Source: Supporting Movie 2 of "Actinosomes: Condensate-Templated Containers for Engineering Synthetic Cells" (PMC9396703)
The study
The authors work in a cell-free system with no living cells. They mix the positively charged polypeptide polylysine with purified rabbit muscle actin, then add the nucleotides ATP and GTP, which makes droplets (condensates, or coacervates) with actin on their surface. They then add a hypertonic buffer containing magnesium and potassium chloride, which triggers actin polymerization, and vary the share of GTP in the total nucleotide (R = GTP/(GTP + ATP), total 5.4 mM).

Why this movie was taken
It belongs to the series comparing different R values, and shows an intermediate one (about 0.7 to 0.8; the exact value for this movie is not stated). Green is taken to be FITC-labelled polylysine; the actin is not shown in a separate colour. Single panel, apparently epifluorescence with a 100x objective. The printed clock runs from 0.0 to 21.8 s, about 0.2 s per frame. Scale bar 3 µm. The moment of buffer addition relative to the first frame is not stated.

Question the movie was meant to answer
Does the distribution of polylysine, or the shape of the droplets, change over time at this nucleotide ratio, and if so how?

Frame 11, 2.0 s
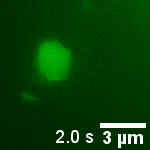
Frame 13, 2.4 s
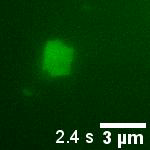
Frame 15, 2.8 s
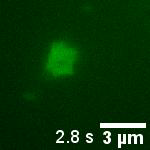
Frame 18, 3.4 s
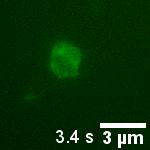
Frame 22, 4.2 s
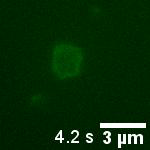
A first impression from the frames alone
Loss switches from a receding margin to an emptying core, at nearly fixed outline. Seen: until about 2.0 s the outline shrinks while the interior stays about equally far above background. From about 2.4 to 2.8 s the outline stops shrinking and the interior loses most of its polylysine, leaving a rim by about 4.6 s. Established: a uniform liquid drop dissolving from its surface should keep shrinking. Inference: the margin becomes resistant to dissolution while polylysine, nucleotides and small ions still cross it. Polylysine bound to polymerized actin could be that margin, but actin is unlabelled. Salt-driven core dissolution and actin ATP hydrolysis both fit. The near-coincidence of arrested shrinkage and hollowing suggests a timed change in the surface rather than one continuous dissolution.

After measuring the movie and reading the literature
Droplet stops shrinking, then empties into a shell
In one salt-treated polylysine droplet, the edge first recedes and turns angular while the inside is still bright; then the edge stops and the inside empties unevenly, leaving a dim ring.

What can be claimed rests on one droplet in one movie. No other movie of this paper shows a condensate becoming hollow, and actin is not visible here. The tests that would establish cause (labelled actin, no actin, blocked polymerization, non-hydrolysable ATP) cannot be run from these files.

Within that limit, the sequence is real. From 1.0 to 2.0 s the projected area falls by about a fifth while the centre dims about 5%. The outline then becomes angular. After removing size and elongation, the corner pattern of the later shell is absent up to 1.6 s and clearly present by 2.2 s, above rotated controls, while the droplet is still bright. Area stops falling at about 2.9 s and the centre begins to fall about five times faster at 2.7-2.9 s. Most core loss is at 3.2-4.0 s, later than first reported.

Several measurements limit the claim. Area and core fall together by about 22% between 2.0 and 2.8 s, so the switch is not clean. The outline apparently grows by about a fifth afterwards; modelling shows that blur can produce this, and for a ball-like droplet can hide further recession. Corner agreement weakens during break-up. The centre empties unevenly, through an off-centre dark lobe, as vacuole-forming coacervates can.

Total polylysine signal falls almost linearly, with at most about 20% slowing near 2.6 s, and even that depends on integration margin and display gamma. This favours one continuing outflow with a boundary that reaches its limit; a separate timed surface event is possible but not needed. The rim brightens slightly with the core before 0.8 s, then declines, and does not brighten while the core empties.

An actin-polylysine skin is the likely limit, by inference. The paper's figures show actin at the surface before salt, colocalized shells afterwards, filled droplets with KCl or Mg alone, and filled droplets when actin is spread inside. Time-lapses at R=1 and R=0 do not hollow.

The source paper already reports shrinkage to a hollow shell and proposes an entangled actin-polylysine margin; its other figures show angular and folded shells. The nearest independent paper opened, PMC10582082, describes vacuole-derived liquid shells. What remains new is order and timing in one droplet: corners first, then arrest and faster core loss together, then uneven emptying. This is a modest refinement needing raw two-colour data from many droplets.

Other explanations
1. Vacuole-type core dissolution without any change in the surface, about 20%. For: off-centre lobe and bright remnant; vacuoles are a published dissolution route for coacervates. Against: corners precede the lobe and survive it; no shell without polymerization conditions. May act together with the best explanation.
2. Timed surface event (polymerization or ATP hydrolysis reaching a threshold), about 12%. For: corners appear between 1.6 and 2.2 s; breaks in area and core at 2.7-2.9 s; possible 20% slowing of total loss at 2.6 s. Against: that slowing is weak; actin unseen; time of buffer arrival unknown. Not separable from the best explanation without actin imaging.
3. Blur, thickness or focus making the arrest look sharper than it is, about 8% as main cause. For: solid-ball against hollow-ball bias is large. Against: persistent corners and about threefold core loss in 0.8 s.
4. Bleaching, lamp or saturation: rejected. Display gamma: cannot create corners or reorder the events, but does affect total-loss shape.

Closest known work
Nearest: PMC9396703 (opened, source): same transformation and proposed actin-polylysine margin. New here, from 1 droplet: corners appear before emptying, slope breaks coincide, emptying is uneven.
Nearest independent: PMC10582082 (passages opened): dissolving fuel-driven coacervates become spherical shells by vacuoles; same: core lost before margin; differs: liquid shell, no actin, no facets.
PMC10275875 (passages opened): DNA droplets shrink and form vacuoles during enzyme cleavage; differs: vacuoles pop, no lasting shell, minutes.
PMC4756681 (passages opened): polylysine/DNA droplets form vacuoles in electric fields, suppressed by salt; differs in trigger, and weakens a simple salt-vacuole comparison.
PMC10870063 (passages opened): protein coacervates become vesicle-like with gel-like rim; differs in components and trigger.
PMC9306657 (passages opened): silk coacervates inflate into vesicles; opposite size change.
PMC12147158 (passages opened): surface proteins protect coacervates from dissolution; no hollowing in passages read.
Other search hits not opened; none listed there describes this sequence. Search covers titles and abstracts of open papers only.

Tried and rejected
Re-expansion after 3.2 s: not accepted, because blur modelling can give it. Fixed absolute threshold: unusable in early haze. My first claim that total loss has no break: softened after the broken-line test found possible 20% slowing. My first wording that rim never exceeds its start: wrong, it rises about 7% by 0.8 s with the core. First corner correlation: unsuitable alone, since elongation gave r 0.75 even at time zero; replaced by ellipse-free test with rotation control. Bleaching, lamp, saturation. Neighbour droplet as a second case: signal goes from about 80 to a 24-28 plateau, but too small to resolve.

